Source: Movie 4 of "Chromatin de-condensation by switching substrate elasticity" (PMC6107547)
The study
The authors move human SW480 colon cancer cells back and forth between a soft polyelectrolyte multilayer film (about 20 kPa, called E20) and stiff glass. Each soft step lasts 24 h; surviving cells are then collected and amplified on glass before the next soft step. They examine survival, adhesion, motility and chromatin.

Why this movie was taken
It is part of the motility comparison between glass and successive soft steps. By file order and text it shows untreated cells on the third E20 (the text does not cite Movie 4 individually for this condition). Left: phase contrast overlaid with the DNA dye Hoechst 33342 (blue, labelled H42). Right: the Hoechst channel in grey, labelled "Cells tracking"; coloured nuclei are those tracked by software, with lines for their paths. Cells that died were excluded from tracking. Filming began after 24 h of culture; one image every 15 min for 20 h; clock printed. Scale bar 100 µm.

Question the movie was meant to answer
How do cells on the third soft substrate behave over 20 h, in position and in shape, and how far, if at all, do they travel?

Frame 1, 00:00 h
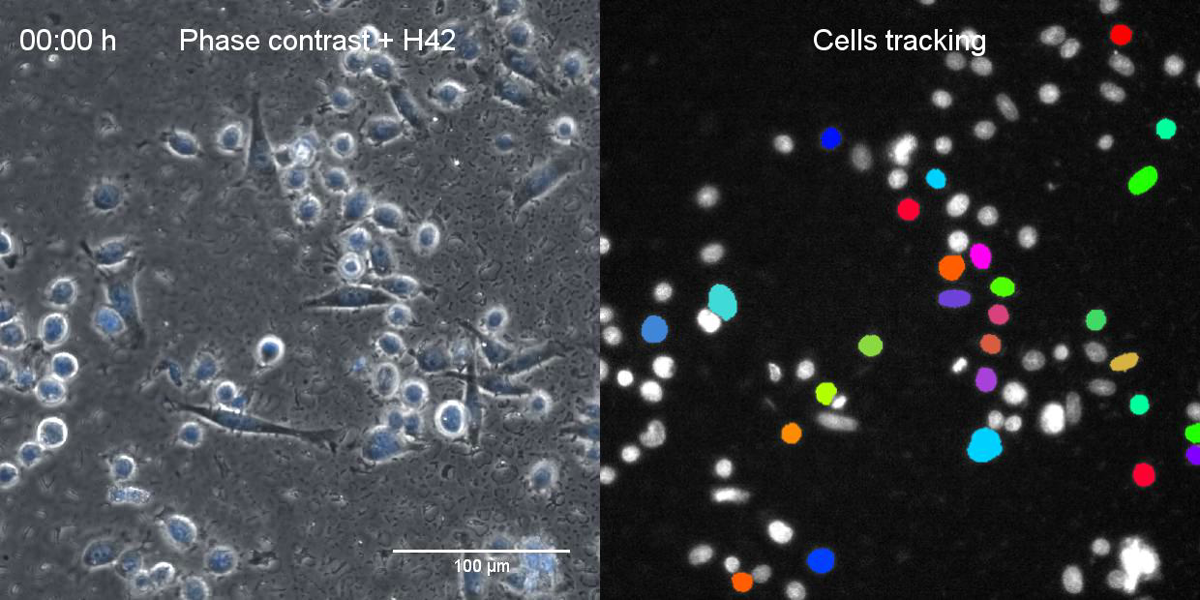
SW480 cells come from a colon carcinoma and adhere through integrins that link the substrate to the actomyosin cytoskeleton. In many adherent cells, a stiff surface lets these adhesions mature under tension, so the cell can spread, polarise and pull itself along. A compliant film resists that pull less, and adhesions often stay small, though film chemistry matters too. These cells have survived two earlier soft steps, with regrowth on glass between them, and have now spent 24 h on their third 20 kPa film. The movie asks whether they crawl or merely change shape in place; the nuclei, whose DNA binds Hoechst, serve as position markers.

The population is mixed at the start. Most cells are rounded or barely spread, with bright phase halos showing that they stand tall on the film, singly or in loose groups. A minority are firmly polarised into spindles, some with processes extending tens of micrometres, so this film can support strong elongation. Several spindle cells carry oval, dimmer nuclei, probably flattened and stretched along with the cell body. Small, very bright nuclei and one dense cluster suggest condensed chromatin, from dying or dividing cells, or nuclei stacked in depth; a single frame cannot separate these. No paths exist yet, so motility remains open.

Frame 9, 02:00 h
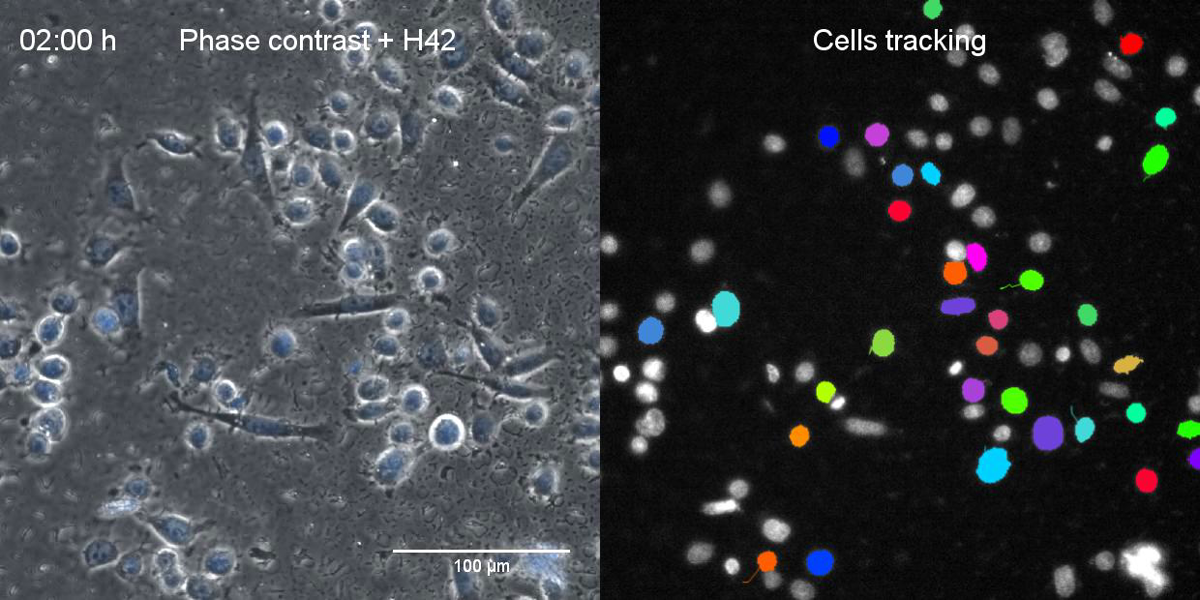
The cells remodel much more than they travel. Most tracked nuclei end within a few micrometres of their start, including that of the central spindle, so strong elongation does not by itself mean migration. A few shift roughly 12-20 µm, among them a tapered cell at the upper edge of the population that moves with its narrow tail trailing, as expected of front-rear polarity.

Shape changes run both ways. An isolated round cell loses its tall phase halo within about an hour as its nucleus broadens, consistent with spreading. Another cell draws in its long processes and becomes compact while its nucleus rounds and moves, probably because adhesions let go and cortical tension pulls the body in. In the longest spindle, the nucleus advances about 15 µm while the tip ahead slightly retracts, so nuclear tracks can record movement inside a cell as well as crawling. Newly marked nuclei partly reflect when the software began tracking.

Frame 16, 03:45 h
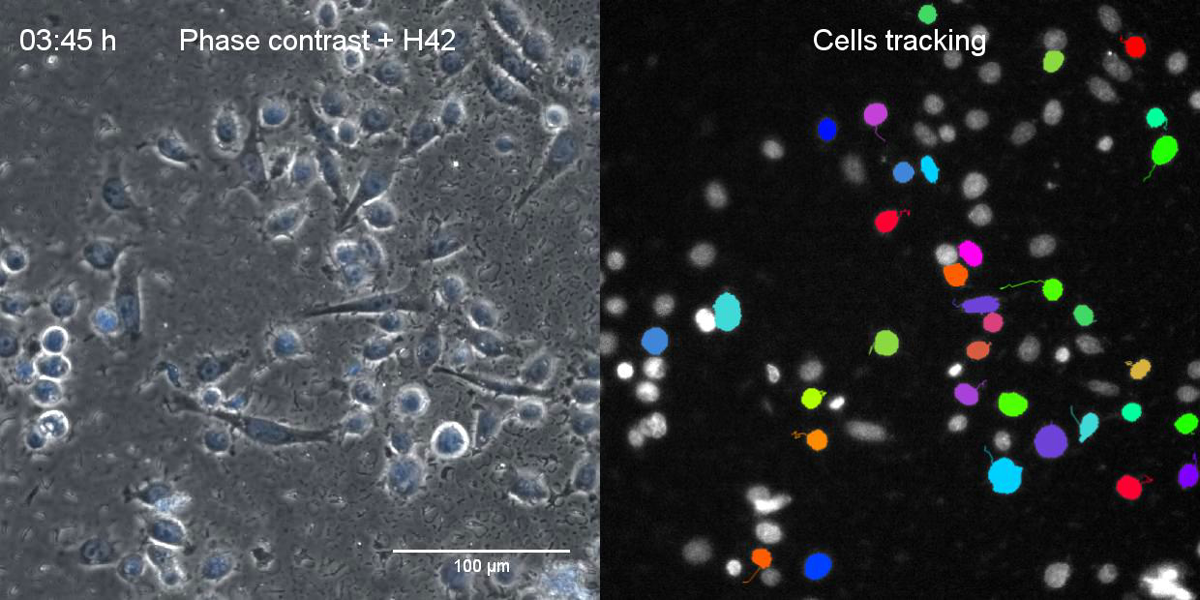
A minority of cells are now travelling slowly, though most still hold their places. The farthest mover keeps its heading and adds roughly 13 µm, putting it almost 30 µm from its start, while the tapered cell near the upper edge advances about 8 µm, still with its tail behind.

The central spindle, stationary in my last note, now moves: its leading end pushes more than 10 µm forward past a compact neighbour, and its nucleus advances steadily by about 13 µm. Its trailing tip hardly follows, by a few micrometres at most, so the cell is probably protruding in front and moving its nucleus forward while rear adhesions still hold. By contrast, the longest spindle's nucleus stalls. A rounded cell in the upper middle flattens and tapers as its nucleus shifts about 9 µm, linking spreading to displacement.

Several compact, very bright nuclei have stayed unchanged for nearly 4 h, favouring dying or dead cells over mitosis. One such body tumbles about 30 µm among live neighbours, probably carried passively.

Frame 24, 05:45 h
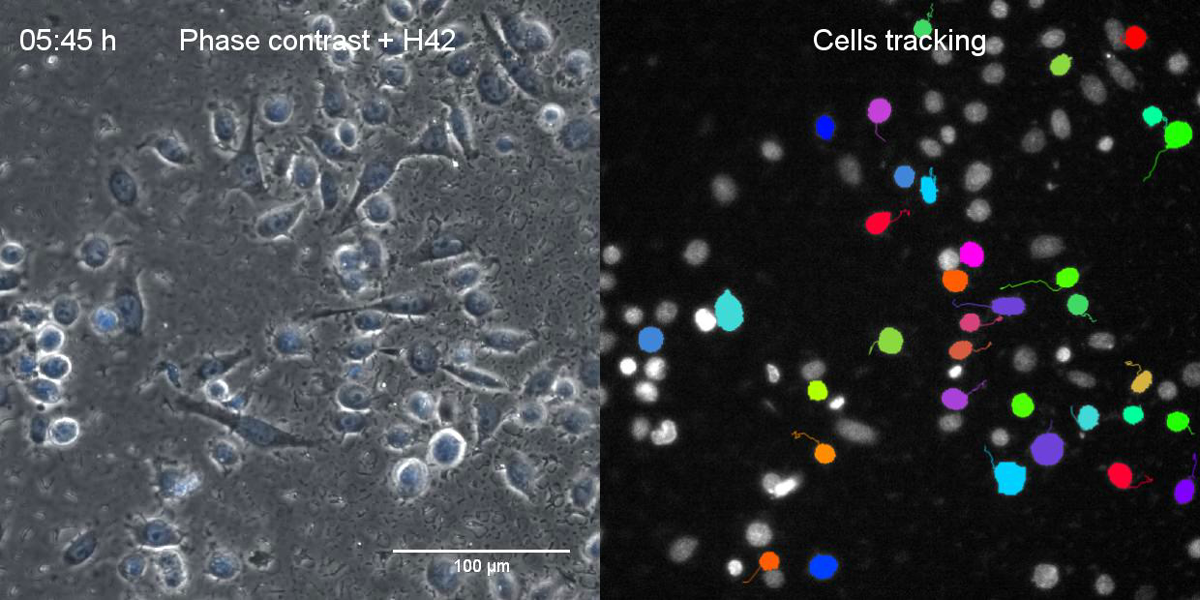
About a third of the tracked cells now shift 7 µm or more, still only a few micrometres per hour. The central spindle's nucleus moves steadily forward about 16 µm while both ends of the cell stay nearly in place, so this interval shows mainly nuclear transport toward the front extended earlier, with rear adhesions probably still holding. Two compact cells directly beside it shift 10-13 µm the opposite way, which excludes stage drift and suggests that each cell follows its own polarity, though local pushing is possible.

The farthest mover continues to nearly 37 µm from its start. A tapered cell at the margin travels about 12 µm and loses its long visible tail after 04:45 h, probably by rear release and retraction.

One tall, round cell blebs violently between 04:15 and 04:45 h. Its nucleus ends about a quarter smaller, beside a dark body without Hoechst signal and without a second nucleus, which fits strong cortical contraction better than division; nothing yet shows that it is dying. The dense Hoechst-bright cluster slides steadily out of the field between 03:45 and 05:00 h, probably loosely attached dead material being carried passively.

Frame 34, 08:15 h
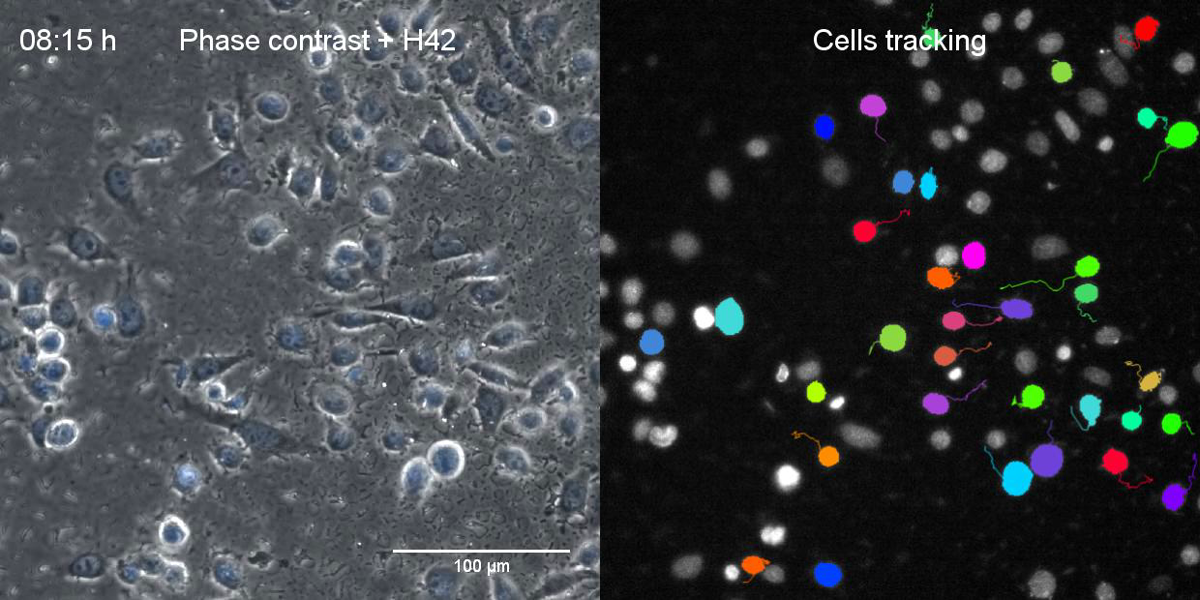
The cells keep creeping locally, each on its own heading. The farthest mover adds about 13 µm, reaching roughly 50 µm from its start, but it slows toward the end. The central spindle's nucleus nearly stalls, gaining only about 5 µm, so its earlier advance was a burst rather than a steady run. The compact neighbours continue the opposite way by about 9 µm each, maintaining their direction despite lacking long processes.

Shape still switches both ways. A rounded cell toward the sparse side flattens and tapers as its nucleus shifts about 8 µm. In the upper middle, a long spindle shortens into a compact cell; its nucleus rounds and moves about 12 µm, half of that after 07:45 h, which suggests rear release followed by contraction.

Near the lower margin, one cell rounds by about 07:00 h and enters what looks like mitosis: its Hoechst-stained chromatin condenses into a ring by 07:30-07:45 h, as in prometaphase, and into a crescent by 08:00 h, when the cell shrinks and blebs. At 08:15 h the chromatin is two-lobed within one cell, and no separated daughters are visible yet.

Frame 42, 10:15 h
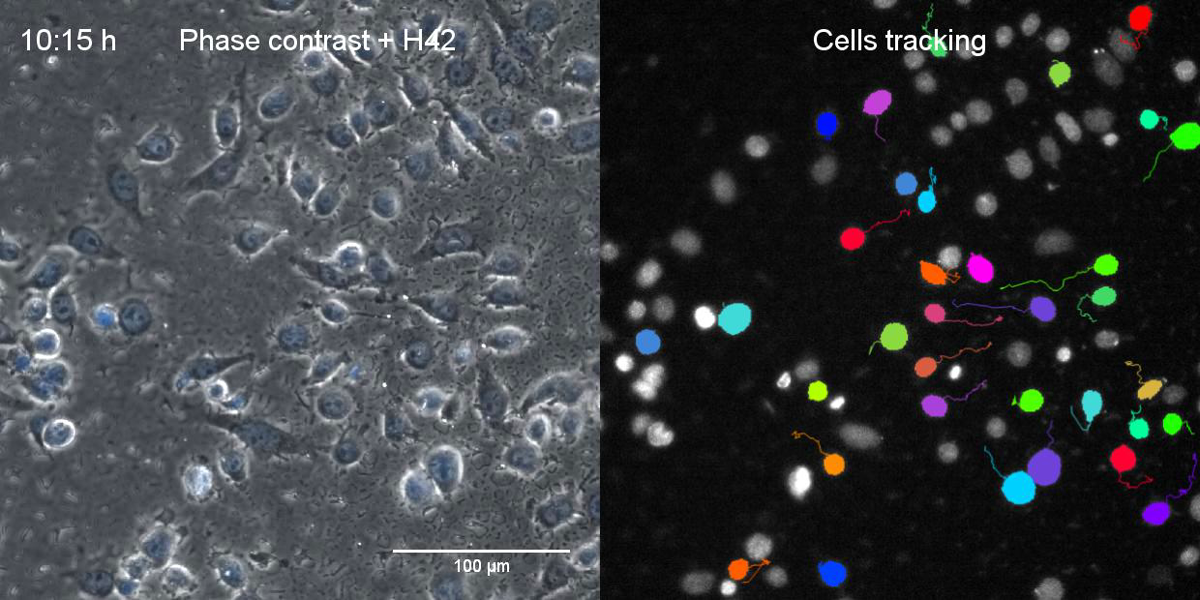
The travelling minority keeps going, mostly on earlier headings, while much of the population stays in place. The central spindle's stall was a pause: its nucleus advances steadily by about 15 µm and the cell now looks wedge-shaped, broad around the nucleus with a thin tail behind. That shape fits renewed crawling, with protrusion ahead and adhesions still holding the rear. Its two compact neighbours continue the other way by about 12 µm each, whereas the next compact cell nearly stops. The farthest mover adds about 10 µm, reaching roughly 60 µm from its start.

A round cell at the sparse edge loses its halo by about 09:00 h and tapers, as its nucleus moves about 8 µm, again pairing spreading with displacement.

The lower-margin cell leaves mitosis: it flattens again and its chromatin decondenses into one broad nucleus, without two daughters that I can resolve, so division probably failed. Nearby, the bright body that tumbled earlier now lies on a rounded, granular cell whose own dimmer nucleus shows through beside it at times. The brightness is therefore probably dead material stuck to or taken up by that cell, rather than its own chromatin condensing.

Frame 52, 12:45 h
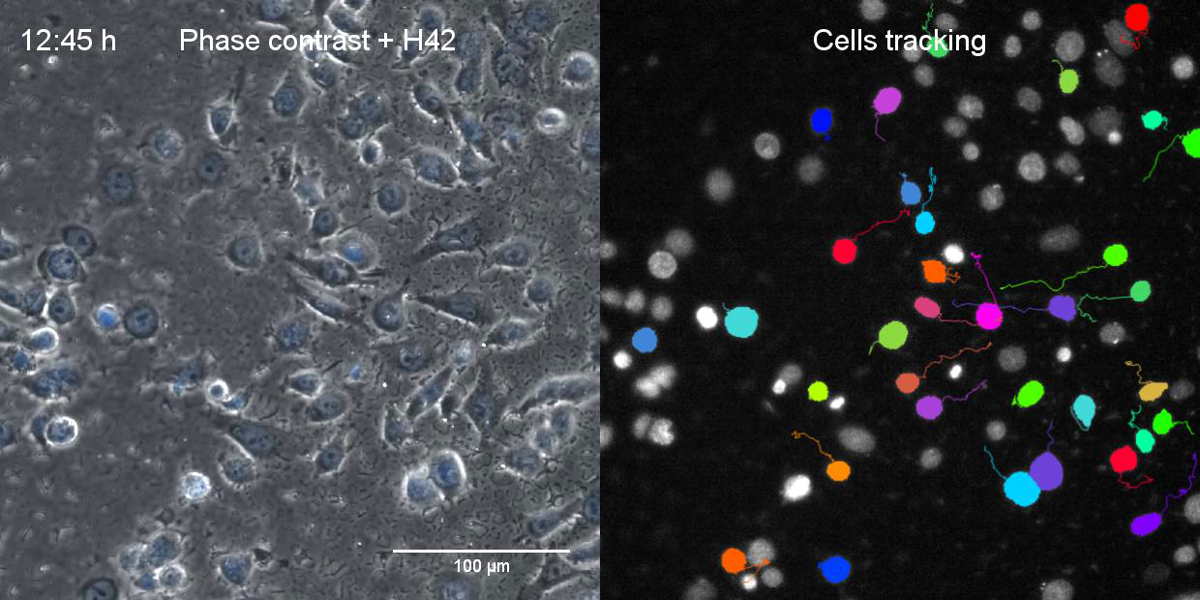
The travelling minority keeps turning over: cells switch between runs and stalls rather than sharing one pace. A compact cell in the centre, almost stationary until now, moves about 27 µm. It covers over a third of this in the first half hour, leaving thin retraction fibres behind, and then slows, which suggests sudden release of an adhesion followed by crawling. The central spindle adds a steady 11 µm or so, and another nearby cell advances about 20 µm, mostly after 11:00 h. The farthest mover stalls after about 11:30 h, nearly 70 µm from its start. Of the spindle's two compact neighbours, one continues about 14 µm and the other slows to about 6 µm.

A rounded central cell provides the clearest mitosis so far: its Hoechst-stained chromatin condenses into a ring-like mass by 11:15-11:30 h and a bar resembling a metaphase plate at 11:45-12:00 h. By 12:45 h the cell has flattened around one compact mass with a weaker halo, but with no separated daughters, so the outcome is unresolved. The granular cell near the lower margin stays rounded at about the same size with its bright material in place, so nothing here shows that it is dying.

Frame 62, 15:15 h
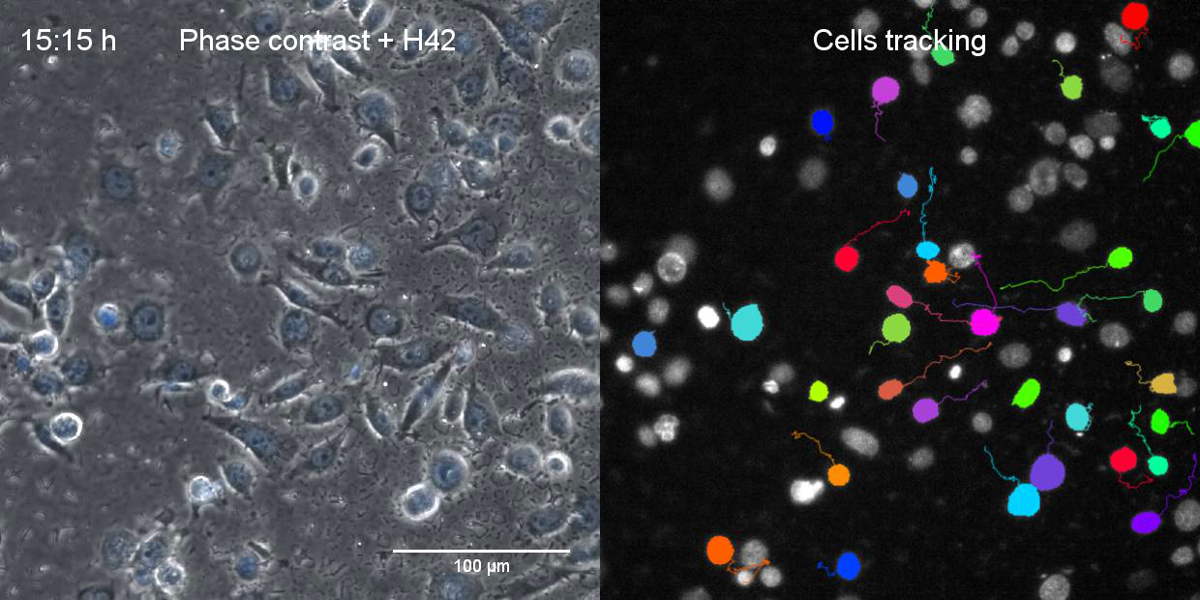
The cells keep alternating between pauses and short runs, and the active ones have largely changed. The farthest mover stays stalled, the central spindle gains only about 6 µm, and the compact cell that jumped earlier nearly stops, whereas one of the spindle's two counter-moving neighbours adds about 11 µm. The other, now drawn out with a narrow nucleus, barely shifts until 14:00 h, then surges to a total of about 17 µm in its earlier direction, probably through release of the rear or nuclear transport along the elongated body.

Near the right margin, a cell rounds up by about 14:30 h, and half of its roughly 16 µm shift comes afterwards, so weakened adhesion and passive movement may contribute.

The metaphase-like cell stays flat as its chromatin decondenses into a broad, textured nucleus, supporting mitotic exit; without resolved daughters, as in the lower-margin cell before it, overlapping nuclei or failed division both remain possible. At the sparse edge, another nucleus shrinks and brightens by about 14:30 h as its cell contracts, probably pyknosis in a dying cell.

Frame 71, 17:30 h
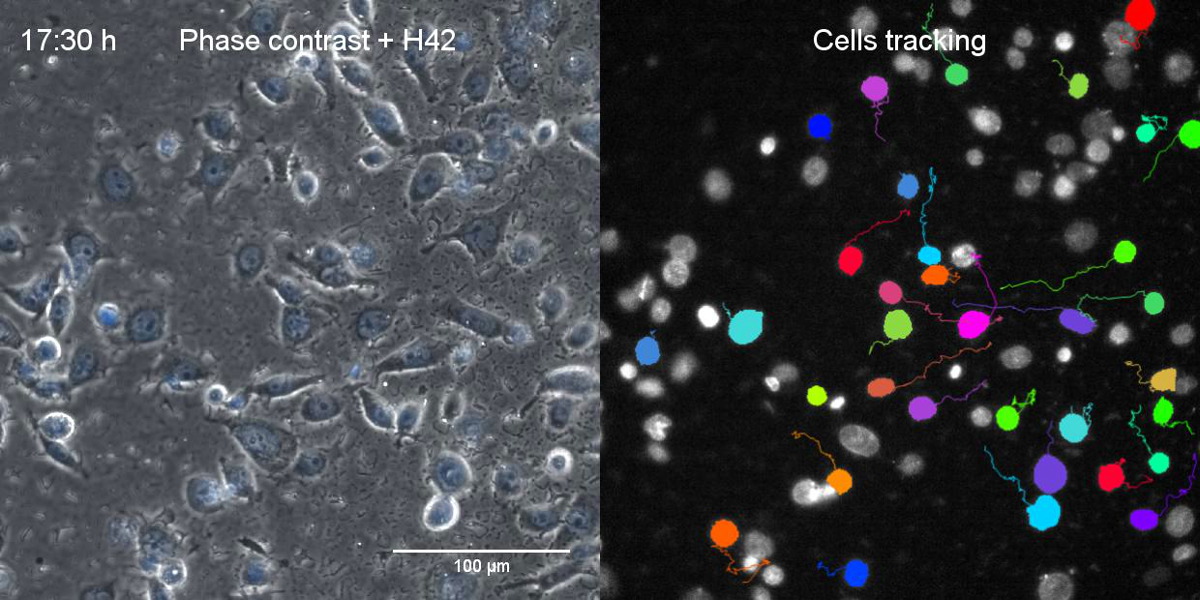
The most active change is now a spindle collapsing rather than a cell crawling. In the lower centre, a long spindle still stretches out at 16:00 h but is compact by 16:30 h. Its nucleus rounds and jumps about 13 µm in that half hour, making most of an overall shift near 18 µm, then barely advances. An abrupt pull followed by arrest fits adhesions at one end letting go and actomyosin tension drawing the body toward the end that still holds.

Below it, a tall round cell swings about 13 µm around a nearly stationary neighbour while keeping a similar distance between nuclei. It is probably weakly held by the film and tethered to or pressed against that neighbour, so its track need not mean migration.

Near the lower margin, the rounded granular cell loses its halo and spreads again; a broad round nucleus emerges beside the bright streak, which argues that it is alive and carrying foreign DNA-bright material.

The farthest mover remains stalled, and most other central tracks gain only about 3-6 µm. The formerly metaphase-like cell keeps one broad, textured nucleus, so no separated daughters support a completed division.

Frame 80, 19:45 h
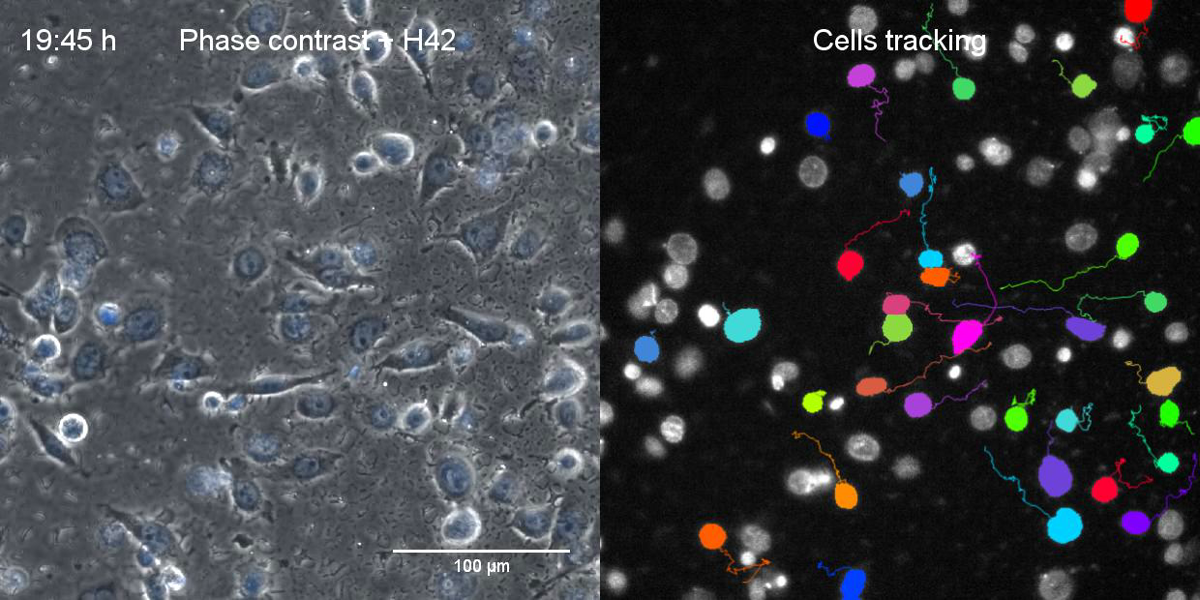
The population ends mostly as it behaved throughout: shape changes repeatedly while net travel stays modest. In the upper middle, an elongated cell contracts into a tall, bright sphere by about 19:00 h, its nucleus shifting roughly 18 µm toward a small round neighbour. Loss of adhesion with cortical contraction fits best, but early mitotic rounding is possible. Conversely, one counter-moving neighbour of the central spindle, formerly compact, draws out into a thin spindle while its nucleus narrows and advances only about 6 µm, so stretching again outpaces travel.

The tall cell swinging round its neighbour moves another 14 µm or so, partly in a late step, but their nuclei separate from about 22 to 29 µm, which weakens my idea of a fixed tether. A nearby nucleus loses about 40% of its area by 19:00 h while the outline of its cell can no longer be made out, so that cell is probably dying.

The central spindle and farthest mover add only about 4-6 µm, each finishing roughly 75 µm from its start, under 4 µm/h net. Elongation and crawling therefore remain possible on this film, but sustained migration belongs to a minority.

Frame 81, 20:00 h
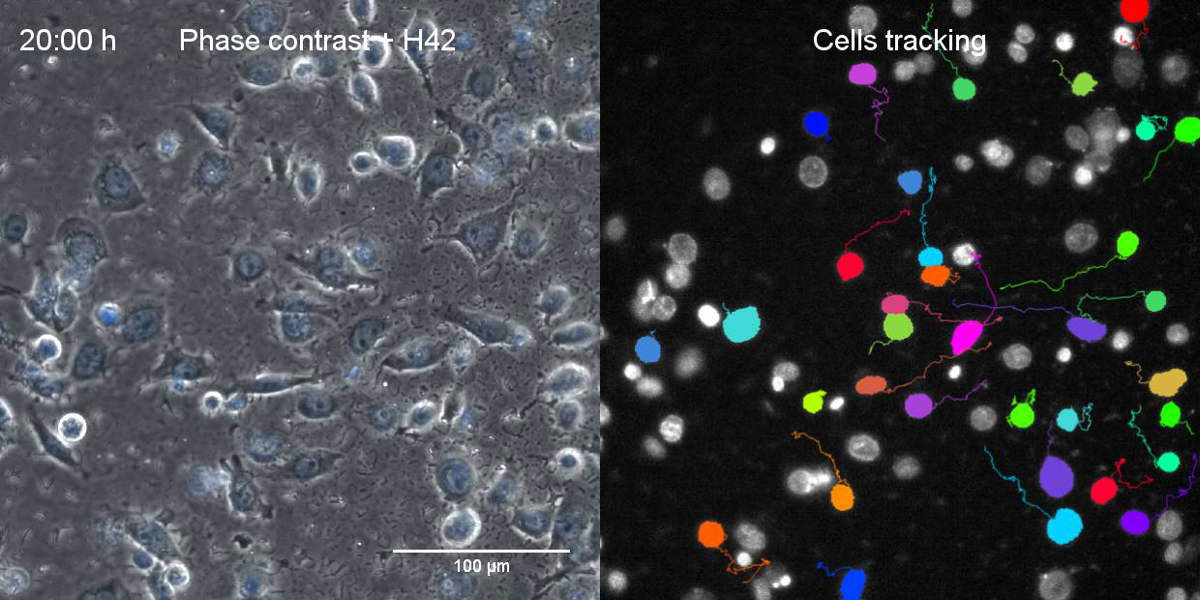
Little changes in this last quarter hour, as expected for cells that crawl only a few micrometres per hour. Most nuclei, including those of the central spindle and the farthest mover, shift by about a micrometre, too little to call migration. Near the right margin, one nucleus stretches slightly and moves about 3 µm, perhaps as its cell spreads. A compact cell in the lower centre also shifts about 3-4 µm, but its looping track ends close to its start.

Over 20 h, then, these cells stay contractile and can polarise, and they convert this into travel unevenly. The central spindle, the farthest mover and one counter-moving neighbour finish just over 70 µm from their starts, and about a third of the tracked cells finish 40 µm or more away, while several others fold back or barely leave their origin. Repeated adhesion, release and cortical contraction probably underlie this. Without the glass cells alongside, I cannot assign it to softness rather than film chemistry or selection of survivors, and the tracks omit cells that died.

